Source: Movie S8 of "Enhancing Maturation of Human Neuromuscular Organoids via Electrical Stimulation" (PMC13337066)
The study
The authors grow organoids containing spinal cord neurons and skeletal muscle from human induced pluripotent stem cells, train some with electrical pulses for days to weeks, and test what this does to their structure and function.

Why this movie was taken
It is the untrained (non-paced) control for organoids trained from day 30 to 40 or from day 50 to 60. It shows a day 60 organoid of the WTC-11 line carrying GFP-tagged titin, with no pulses applied during filming. The view is a single greyscale transmitted-light panel, with no fluorescent marker shown. The field is placed at an outer edge of the organoid, where neural and muscle regions meet, so that the organoid fills about half the frame; the pale area is outside it. The organoid sat in very little medium to limit drifting. The original recordings last 10 min at about 0.096 s per frame; the playback speed and the time span of this file are not stated. Scale bar 50 µm.

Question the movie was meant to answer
Does the border of an untrained organoid move on its own at day 60, and if so how far, how often and how regularly?

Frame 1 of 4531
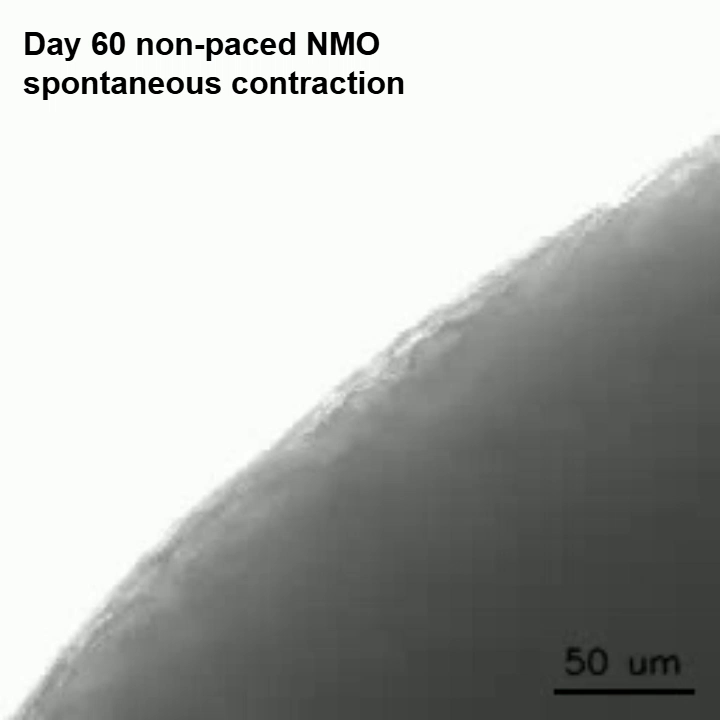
This organoid couples two human tissues: spinal cord neurons and skeletal muscle, grown together from stem cells. In such organoids, motor neurons contact muscle fibres at neuromuscular junctions and release acetylcholine. The fibres depolarize, calcium leaves the sarcoplasmic reticulum, and myosin pulls on actin within sarcomeres, where titin acts as a molecular spring. If enough fibres shorten together, they should drag the surrounding tissue and displace the organoid's border, which recoils as calcium is pumped back. With no pulses applied, any such twitch must arise from within, either from spontaneous motor neuron firing or from the muscle's own excitability; border motion alone cannot separate these. As the untrained control, this organoid shows how much activity development alone produces by day 60.

For now the tissue is a compact, continuous mass. Its margin forms a smooth, gently convex arc, with no gap or detached cells to suggest that the surface is breaking down. A thin, fine-textured outer layer transmits light, while the interior darkens because the tissue thickens inward. Individual fibres, neurons and junctions cannot be resolved, so which tissue lies beneath each stretch of border is unknown. A single frame also cannot show whether the muscle is resting or partly contracted; this margin is the reference for later displacement.

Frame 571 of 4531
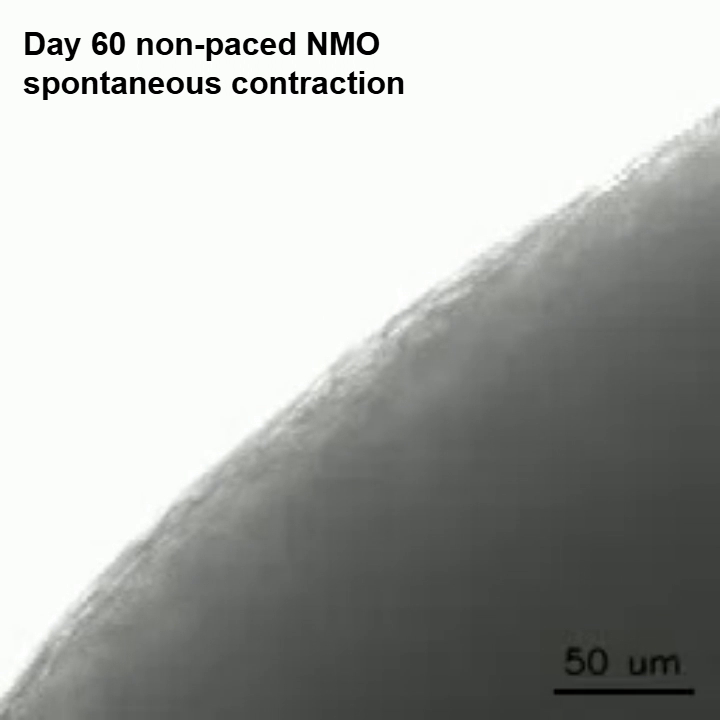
The organoid's border has crept outward by roughly 6–7 µm, probably because the whole tissue is drifting rather than because its muscle is twitching. For most of the interval surface ridges and notches travel with the margin, the arc keeps nearly the same curvature, and all stretches advance together. Settling in the shallow medium fits this, although slow relaxation of muscle outside the field or slight swelling could also push the edge outward.

The start is less smooth. Around frame 20 the whole margin steps outward by about 1.5 µm. Near frame 80 it dips inward again, by about 1 µm toward one end of the arc and much less toward the other, and recovers within about 20 frames. Fibres shortening on one side and relaxing as calcium returns to the sarcoplasmic reticulum could tug the edge like this, but the organoid may simply still be settling in its dish, and a movement this small cannot be assigned to muscle.

So this interval gives no clear evidence of spontaneous contraction. It does not show that motor neurons or fibres are silent: weak or scattered firing may shorten too few fibres to move this stiff, thick mass, and the briefest twitches could fall between the moments compared.

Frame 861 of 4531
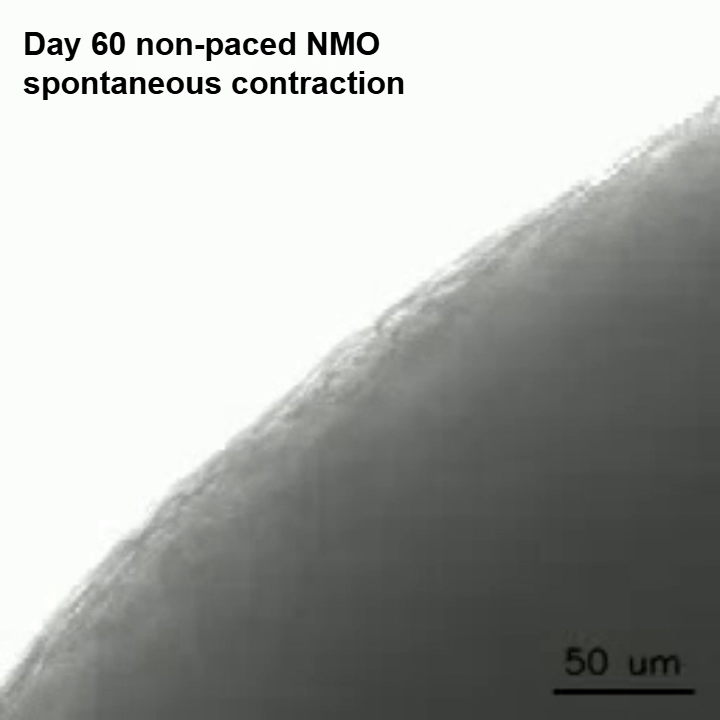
The organoid is still moving outward as one body, and its muscle shows no recognisable contraction. The margin has advanced by roughly another 3 µm, at about the same average pace as before. Surface notches far apart along the border shift by similar amounts in nearly the same direction, with no clear pull inward followed by recoil at the moments sampled. This strengthens the drift reading: a local group of shortening fibres should strain its surroundings unevenly, whereas here the tissue mostly keeps its shape.

The outer layer looks slightly more scalloped around a few notches. The organoid is probably rolling or settling a little, bringing different surface cells into focus, although weak sustained tension in underlying fibres could also pucker the surface.

Any spontaneous motor neuron firing has therefore not recruited enough muscle to hold the border visibly displaced. Brief twitches between these moments remain possible, so their frequency and regularity cannot yet be judged.

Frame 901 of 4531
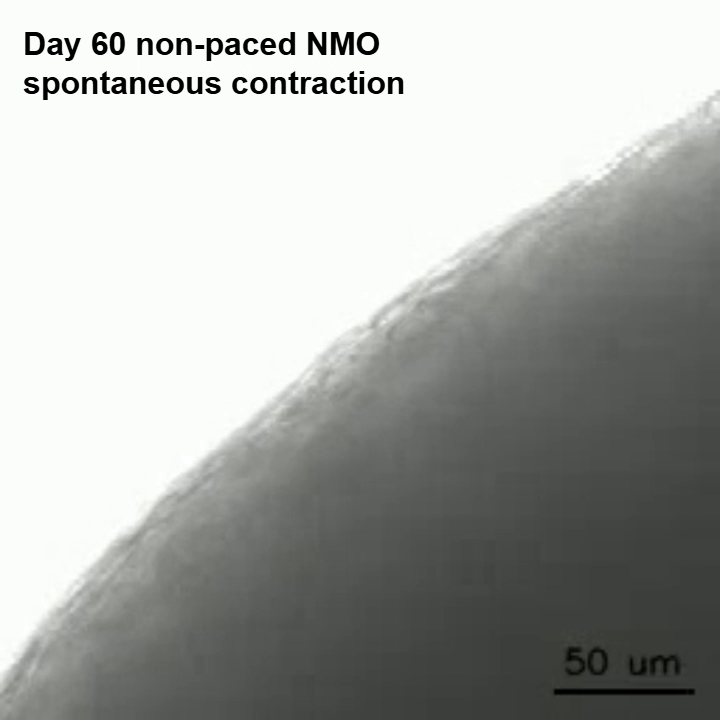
The organoid makes a small, abrupt movement here, the first that steady drift does not explain. Within about 16 frames, under two seconds if the recorded cadence is kept, the whole visible margin steps outward by about 2 µm. The tissue, middle notch included, also slides about 2 µm along the border, toward the thin-edged flank. Over the rest of the interval the organoid gives part of this back: roughly half of the slide and a third of the outward step are undone, leaving the edge about 1.5 µm farther out.

All stretches of border move by similar amounts, without rotating or puckering, and surface folds keep their neighbours. The visible tissue is therefore carried as one block, and fibres just beneath this margin are unlikely to be the direct cause, since they should strain it unevenly. Two causes remain. Muscle elsewhere in the organoid could have shortened and then partly relaxed, pushing this side outward, or the organoid could have slipped in the shallow medium and partly rocked back.

The quick onset and slower partial return resemble contraction and relaxation, but the direction is outward, and one isolated shift establishes no rhythm. It does make purely smooth drift too simple an account.

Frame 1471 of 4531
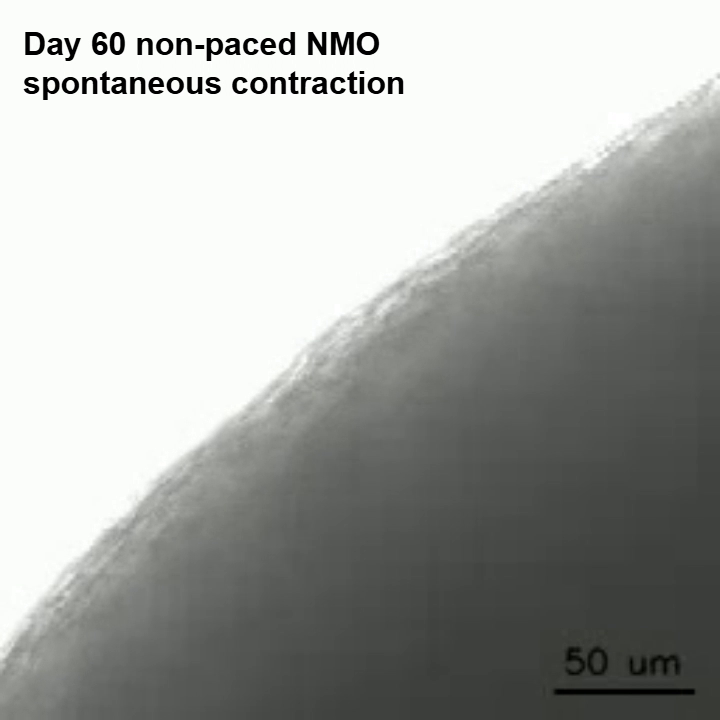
The organoid keeps moving outward through the shallow medium and perhaps rolls slightly, while its muscle still shows no recognisable twitch. The margin ends roughly 5–6 µm farther out, at a slightly slower pace than before the abrupt step in the last note, so that step did not begin a sustained or repeating movement. The overall arc persists, with no clear inward stroke and rebound.

The surface does change. The middle notch remains recognisable for most of the interval, then softens late as a thin, bright fold becomes clearer farther along the flank. Rolling would exchange the cells seen in profile and probably explains this better than cell rearrangement, which would usually be slower. Fibres shortening nearby could also pucker or slide the surface, so a local muscle contribution remains possible.

The border thus continues to give no evidence of rhythmic, coordinated contraction, but twitches shorter than the gaps between sampled moments could have been missed.

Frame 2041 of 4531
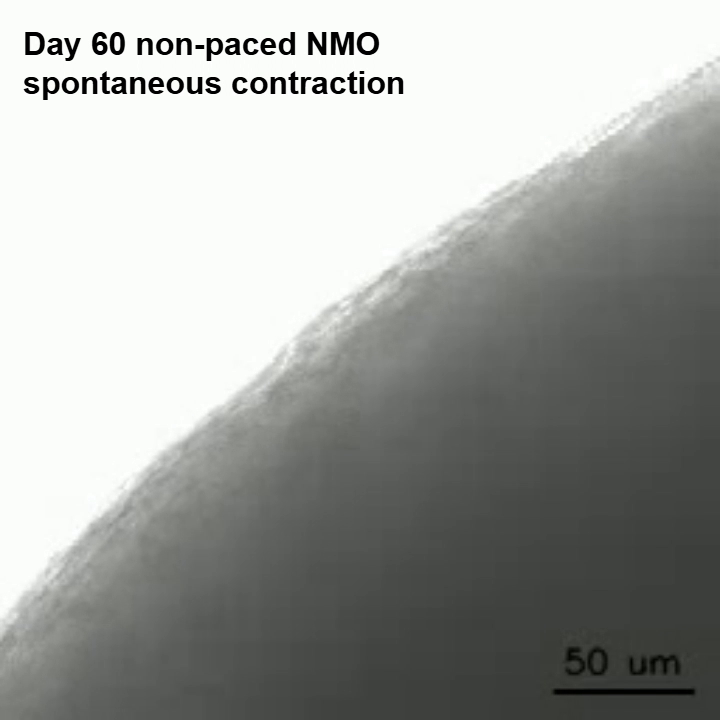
The organoid is still carried outward as one body, and its muscle again shows no recognisable cycle of shortening and recoil. Its margin ends roughly 5–6 µm farther out along the whole visible arc, both flanks alike, so the tissue is being carried without turning in the plane of view. This pace resembles the previous interval and gives no sign that activity is building.

The surface relief partly comes and goes. The middle fold softens about halfway through, then is distinct again by the end, a little outward from its earlier position. One-way rolling would tend to replace the cells in profile, so a small back-and-forth tilt or focus shift fits better. A brief contraction that puckered and released the surface remains possible, but a single recovery, without a clear inward stroke, cannot establish one.

Any spontaneous motor neuron or fibre activity therefore still leaves no sustained or regular pull at this border, though fast twitches could be missed.

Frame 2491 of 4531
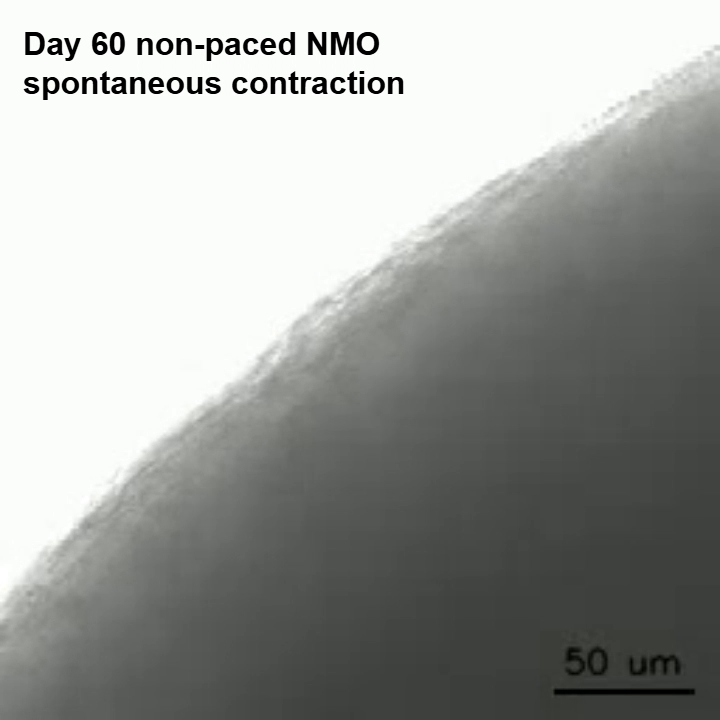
The organoid keeps drifting outward as a nearly rigid mass, and its muscle again produces no recognisable twitch. The margin ends roughly 4 µm farther out at both flanks, a pace slightly slower than before. The middle fold stays recognisable and largely keeps its place relative to its neighbours. Little rolling is therefore needed to explain this stretch, and translation through the thin layer of medium fits better.

Fine relief along the thin-edged flank shifts along the margin by no more than about a micron, partly back and forth, while the outward advance accumulates. Scattered fibre shortening could tug the surface this way, but so could slight rocking, and the movement is too small and irregular to count as a contraction.

More than halfway through the movie, this untrained organoid still shows no coordinated, sustained pull at its border. Either few fibres are recruited together, or their twitches are too brief or too distant to register at the moments compared.

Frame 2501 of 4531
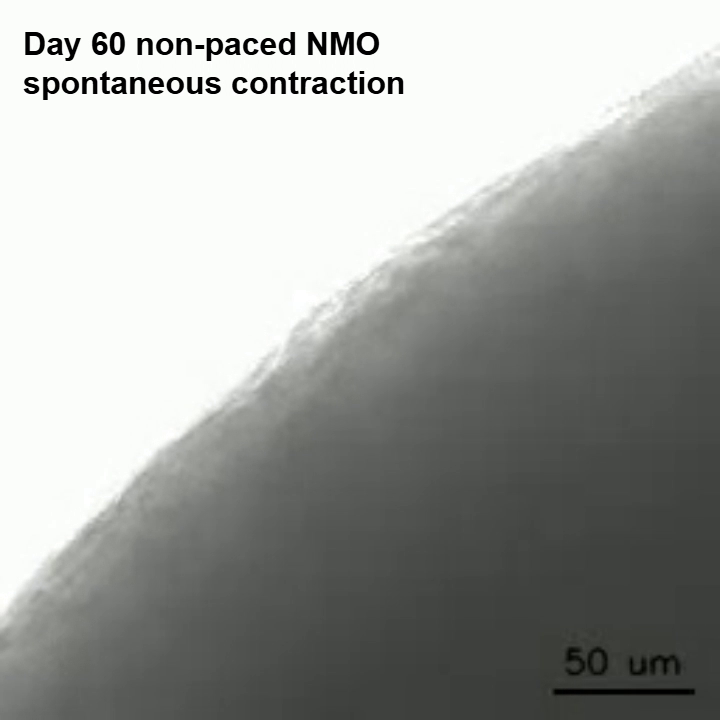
The organoid now makes the clearest candidate for a spontaneous contraction so far: the margin on the thin-edged flank is pulled inward by about 3–4 µm, against the outward drift. The movement builds through the interval, within about a second at the recorded cadence, and has not recoiled by its end. The pull fades along the arc, so that the far flank hardly moves inward, and the middle notch slides a couple of micrometres along the border toward the flank that is drawn in.

Slow drift could not reverse this abruptly. Fibres shortening together would pull tissue at about this speed, as calcium release lets myosin act. The visible arc, however, mostly swings as a nearly rigid piece, by about a degree, around its far flank. The shortening fibres, if there are any, therefore need not lie beneath this margin; muscle deeper or on another side could swing the whole edge.

The surface mottling blurs as the margin moves, so the organoid also tilts or shifts out of focus. A sudden tilt or slip remains possible and might itself be driven by contraction elsewhere. My earlier finding of no coordinated pull now needs this possible exception; only recoil or repetition would strengthen the case.

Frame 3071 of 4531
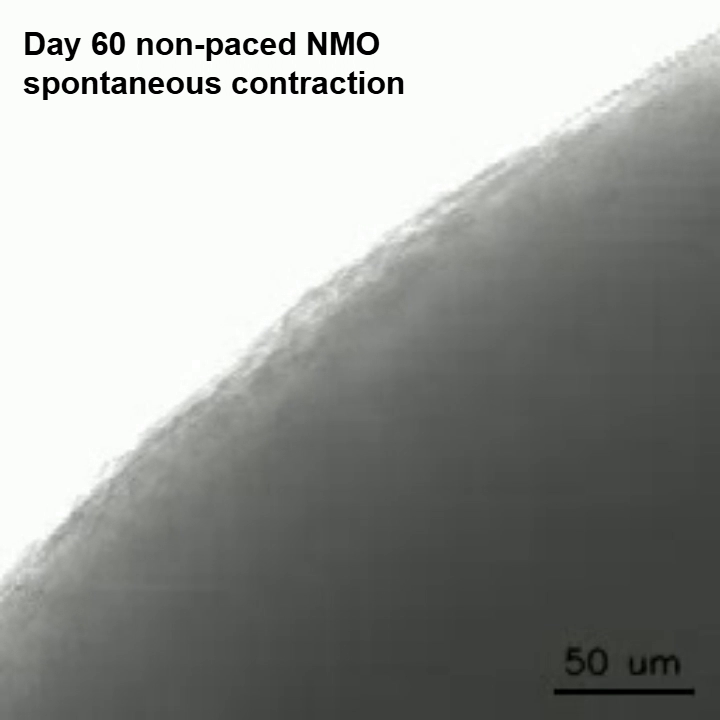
The organoid completes the pull and then releases it, which fits muscle contracting and relaxing as calcium is pumped back into the sarcoplasmic reticulum. The thin-edged flank first draws in slightly farther, to about 4–4.5 µm, over roughly the first dozen frames. It then moves back out, regaining about half the distance in 40 frames and its full starting position in about 70, some 7 s at the recorded cadence. After that only slow drift remains, leaving this flank roughly 8 µm beyond where the interval began and the far flank about 5–6 µm.

This supplies the recoil missing from my last note and strengthens the contraction reading. A rise in one to two seconds and a decay over several outlasts a single skeletal twitch, which lasts well under a second. Repeated or unsynchronised firing, slow calcium reuptake in immature fibres, or viscous surrounding tissue could each stretch it out.

The surface also springs back: the blurred mottling sharpens again, and the same folds return to the margin in nearly their former places. The organoid therefore swung and returned, without lasting rolling or rearrangement. A tilt that reversed would do the same, so muscle is favoured but not proven. No second inward pull follows, so there is still no rhythm.

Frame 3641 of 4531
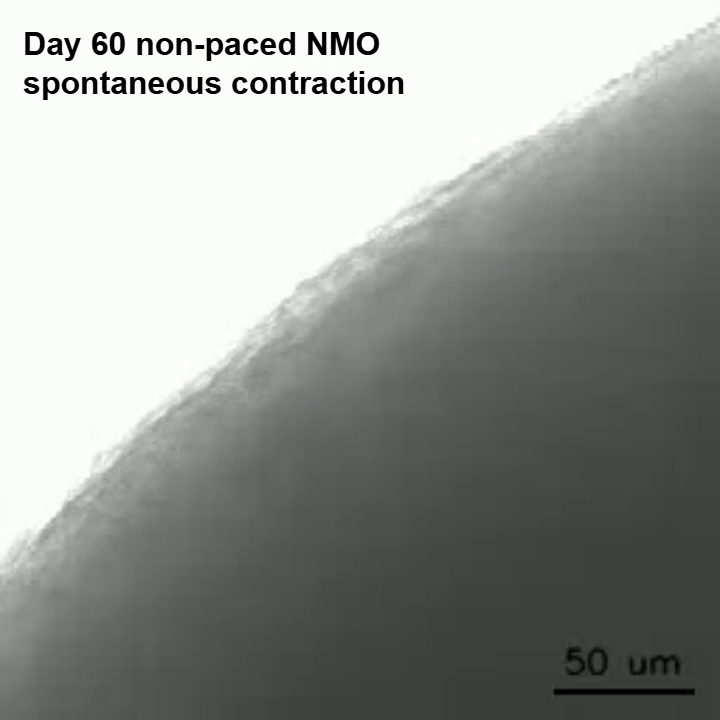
The organoid has gone back to slow outward drift, and its muscle gives no second inward pull like the jerk two notes ago. The margin ends roughly 4 µm farther out, by similar amounts on both flanks, at a pace about a fifth slower than before the jerk. A small frayed tuft on the thin-edged flank and the middle notch both persist and travel outward by similar amounts, so the tissue is probably being carried along with little rolling or local strain.

Fine relief around the notch sharpens and softens without a matching inward shift of the margin, which fits slight tilt or changing focus better than fibre shortening.

The possible contraction therefore remains an isolated event: it has neither repeated at the moments compared nor left the border visibly held inward. If it was muscle, spontaneous motor neuron or fibre activity here recruits enough force only rarely, although brief twitches could still have been missed.

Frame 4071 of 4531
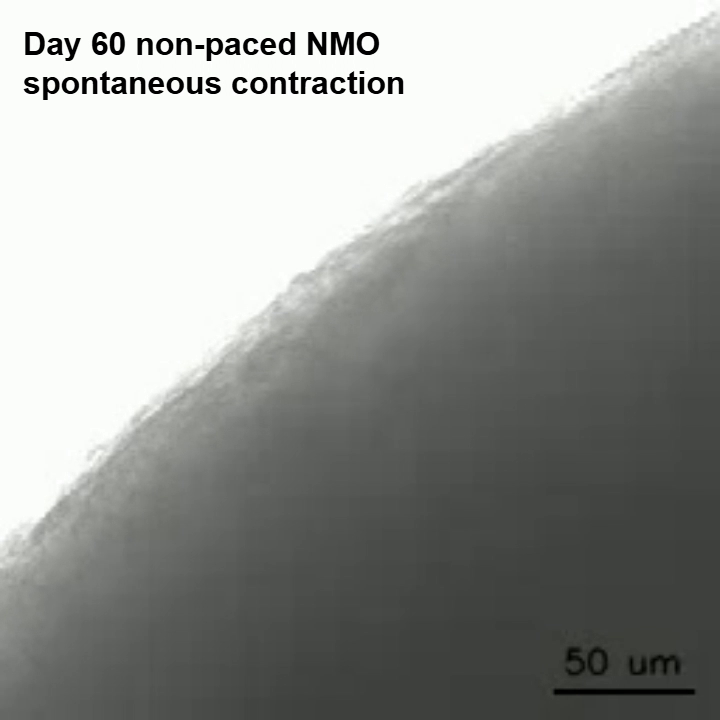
The organoid keeps drifting slowly outward, and its muscle still gives no second pull like the earlier candidate contraction. Its margin ends only about 2–4 µm farther out, probably at a slightly slower pace than in the last interval, and no stretch of border is drawn inward and then released.

The frayed tuft and middle notch keep their order and spacing, so lasting shortening of fibres between them is unlikely. A rounded dark patch just inside the margin loses definition about halfway through and stays fainter, while the tuft stands out more clearly. Because these changes come without a matching displacement of the margin, slight tilting or a focus change explains them better than contraction.

With most of the movie past, the inward jerk and its later return remain an isolated episode. That fits sparse, poorly coordinated recruitment in this untrained muscle, though silent motor neurons, weakly coupled junctions or twitches too brief to be sampled would look the same here.

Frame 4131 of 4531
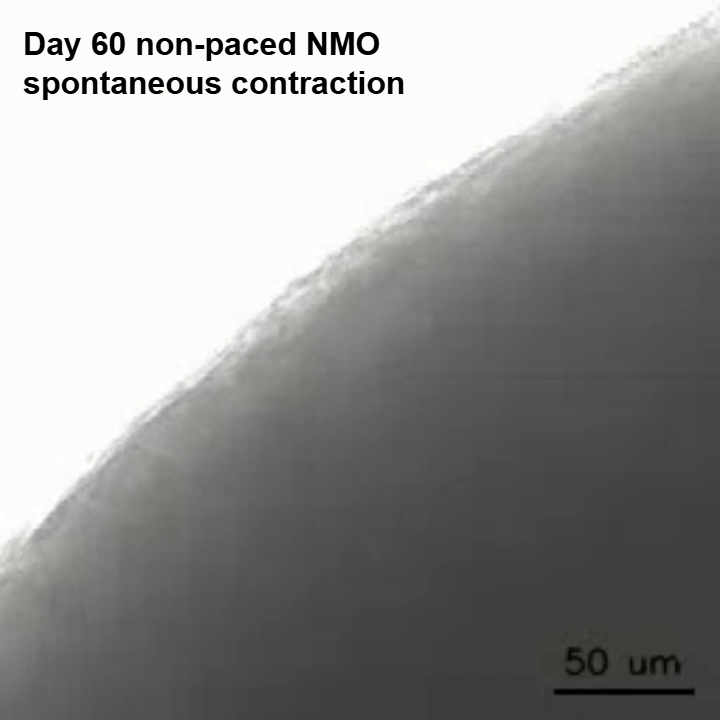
The organoid now gives its second candidate contraction, and it closely repeats the first. The thin-edged flank is drawn inward by about 4.5–5 µm over the first 20 frames or so, stays there for about a second and a half at the recorded cadence, then moves back out, recovering most of the distance by the end. As before, the pull fades toward the far end of the border, the middle notch slides a few micrometres toward the thin-edged flank and largely returns, and the arc swings by about 1.5° as a nearly rigid piece. Fibres shortening together, then relaxing as calcium is pumped away, would produce this sequence.

The cycle lasts several seconds at the recorded cadence, too long for one twitch. Unsynchronised or repeated firing, slowed by viscous tissue, could prolong it. The tuft and surface mottling blur during the pull, so the organoid also tilted or changed focus; a reversible tilt remains possible.

The earlier jerk is therefore no longer isolated. Two pulls with the same flank, direction, size and quick-in, slower-out course are less likely to be chance slips, and suggest the same group of fibres recruited twice. Their separation, about 1,600 frames or two and a half minutes, shows that such recruitment is rare; one interval says nothing about regularity.

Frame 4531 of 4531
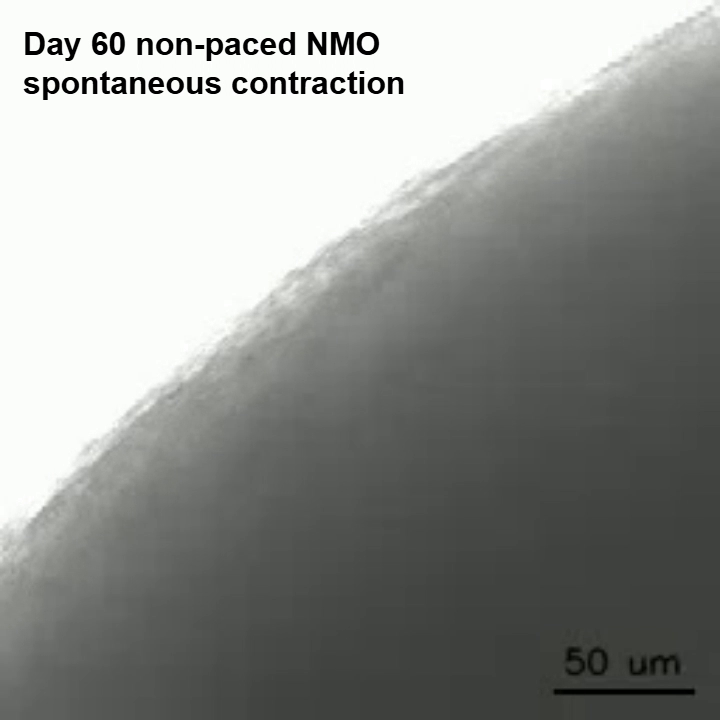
The organoid finishes its recoil and returns to slow outward drift, with no recognisable third pull. The margin ends roughly 3–3.5 µm farther out at both flanks, with the last of the recoil early and steady creep after it. That fits the last tension dissipating as muscle relaxes and viscous tissue rebounds, though a reversing tilt remains possible. The tuft reappears and then keeps its place; brief changes in relief around the middle notch bring no held inward shift of the margin.

Over the whole movie, this untrained border shows about 40 µm of drift and two candidate contractions, each about 4–5 µm on the thin-edged flank and much alike in direction and time course. Only the brief early wobble and the outward step near the first fifth of the movie also depart from the drift. Activity strong enough to move this edge is therefore weak and rare, and two pulls cannot show a rhythm.

Sparse motor neuron firing, immature junctions or poorly aligned fibres could each limit recruitment. In human sensorimotor organoids, curare and botulinum toxin abolish spontaneous contractions, so those are driven by motor neurons (PMC8346474). The same test here would show whether neurons drive these episodes; calcium imaging would show whether muscle was active at all.

